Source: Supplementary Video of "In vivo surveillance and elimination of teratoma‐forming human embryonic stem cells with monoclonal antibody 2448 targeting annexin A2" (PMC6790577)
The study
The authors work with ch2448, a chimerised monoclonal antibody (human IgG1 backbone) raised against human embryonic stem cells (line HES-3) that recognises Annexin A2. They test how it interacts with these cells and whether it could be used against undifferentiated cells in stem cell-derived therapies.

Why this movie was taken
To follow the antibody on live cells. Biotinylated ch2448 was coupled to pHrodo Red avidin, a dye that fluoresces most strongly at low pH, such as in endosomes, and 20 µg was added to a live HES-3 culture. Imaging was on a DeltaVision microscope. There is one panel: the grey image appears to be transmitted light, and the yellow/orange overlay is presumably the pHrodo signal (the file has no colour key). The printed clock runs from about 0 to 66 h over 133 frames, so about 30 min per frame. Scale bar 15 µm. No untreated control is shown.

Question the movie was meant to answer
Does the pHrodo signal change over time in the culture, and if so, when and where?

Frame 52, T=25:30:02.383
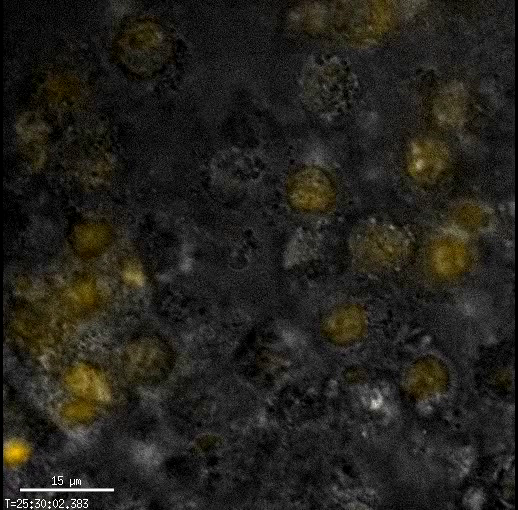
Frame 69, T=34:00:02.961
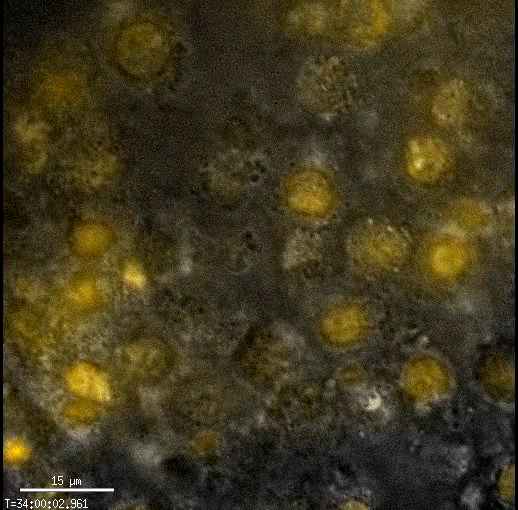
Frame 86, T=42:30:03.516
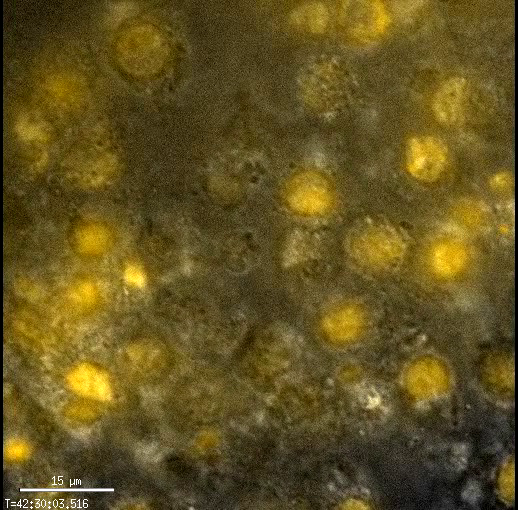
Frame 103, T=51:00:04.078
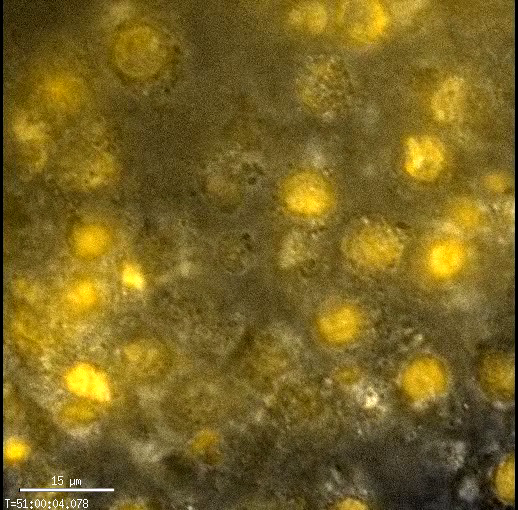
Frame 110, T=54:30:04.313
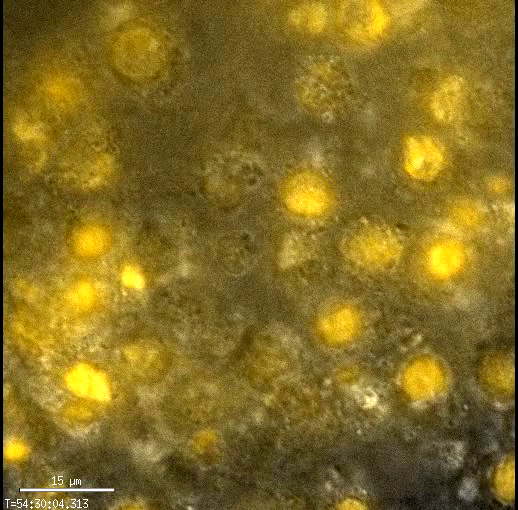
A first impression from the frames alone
Label builds too slowly for either prompt endocytosis or simple leakage into open cells. Seen: no widespread signal until 17.5 h, then gradual brightening over many hours in immobile bodies. Established: 2448 enters another cell type within minutes (noted earlier), and a protein diffusing into a freely open body under 10 µm wide should also equilibrate in far less than hours. Inference: something slower limits the signal, such as small or progressive membrane lesions, delivery through a dense cell mass, slow binding to exposed internal sites, gradual acidification, or growing autofluorescence. Death alone therefore does not explain the kinetics.

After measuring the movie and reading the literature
Slow brightening is real; the 18-hour start is unproven
The antibody dye in this stem-cell movie really does brighten slowly over about two days, but the 18-hour start is only when it first clears the display's black level, so the timing cannot by itself rule out slow uptake by living cells or leakage into dying ones.

The first reader said that label builds too slowly for prompt endocytosis or simple leakage. The tests that would decide between these (pH-insensitive label, death dye, unlabelled culture, raw intensities, a second movie) do not exist, so the mechanism stays untested. What can be checked is the time course.

The slow rise is real. In 33 of 33 bodies analysed in this single field, signal climbs gradually once visible, at 18-26.5 h. None jumps: the largest one-hour gain is 6.7% of full level, while an arriving particle gives 25%. The 16 that never saturate are still brightening at 65 h.

The late start is not established. The early overlay is exactly zero at every pixel, without camera noise, so dim signal was clipped, and the first eight hours or so show other planes or fields. 'As fast as 18 hr' describes when label becomes visible.

How much lies under the floor is an inference. Brighter bodies appear earlier and rise faster (r=-0.90), and a shared course with a hidden offset of about 60 units predicts 29 of 33 bodies better than none; 27 of 33 agree in timing within 1 h. Against it, separate straight lines without an offset fit the first part better in 22 of 33, pixel noise gives inconsistent offsets, and my earlier background-subtraction test turned out unable to tell the models apart. Blur also makes neighbours look alike. I put a mostly shared course at about 65%; cells that truly start earlier and fill faster remain possible.

Instrument gain is unlikely: one debris spot stayed flat net of haze while bodies rose, and fluorescence fluctuations do not follow the grey light.

For biology this leaves less than was claimed. Instant filling of open cells by an always-bright label is disfavoured. Continued endocytosis of label that was apparently not washed out is not: it too would accumulate for days, and the 15 min signal in ovarian cancer cells concerns surface-loaded antibody in another cell. Diffuse filling of rounded, immobile bodies makes me lean to slow build-up or acidification in compromised cells (about 35%), over endocytosis (25%) and autofluorescence (20%). The paper's own proliferation test, unaffected over 72 h, speaks against antibody toxicity, though not against damage during imaging.

The paper reports the late signal and shows stills, not kinetics. What remains is a caution about a display-limited headline time. Interest is low.

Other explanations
1. Continuous endocytosis with lysosomal accumulation of unwashed label, P about 0.25. For: authors' reading, constant uptake gives near-straight rises. Against: bodies rounded, immobile, diffusely filled, no puncta resolved; not decisive with blur.
2. Rising autofluorescence of dying cells, P about 0.2. For: diffuse, no unlabelled control. Against: Fig 2 signal confined to the undifferentiated region, a different fixed sample.
3. Asynchronous sudden leakage of single cells, P about 0.07. Against: no jump above 6.7% per hour in 33 bodies. Jumps hidden below the floor, about a fifth of full level on the fitted offset, are not excluded; the under-2-h scatter depends on the offset model.
4. Out-of-focus haze dominating and creating the likeness between traces, P about 0.1. For: background rises too. Against: body contrast over background also grows.
5. Lamp, exposure or display gain, P about 0.03. Against: one debris spot stays flat, grey uncorrelated.

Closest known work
PMC6790577 (source, opened in passages): same movie and the 18 h figure. 
PMC5862572 (opened in passages), nearest other paper: same antibody with Cypher5e on IGROV1 cells, signal by 15 min, less with azide; different cell and dye, pre-loaded at 4 °C, no 60 h course. 
PMC8720079 (opened in passages): authors hypothesise under 2 h between 10 kDa dextran entry and SYTOX Blue staining in dying L929 cells; smaller probe, different cells. 
PMC2746604 (opened in passages): IgG diffusion measured in spheroids by photobleaching; passages give no time for filling a stem-cell mass. 
Left as new: only that the 18 h figure is a clipped display reading, a measurement caveat and not new biology.

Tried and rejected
Withdrawn: background-subtracted back-extrapolation to 10 h as independent support, because the no-offset model gives 10.7 h. Failed: black-level depth from pixel noise (67, 41, -1). Weak: depth from shared wiggles, two of four windows uninformative. Rejected: frame 132-133 jump as a gain calibration, since grey shifts too; lamp gain; drift; rim-to-centre front from 25 h, 22 h profiles flattened by clipping. Literature searches gave nothing closer.

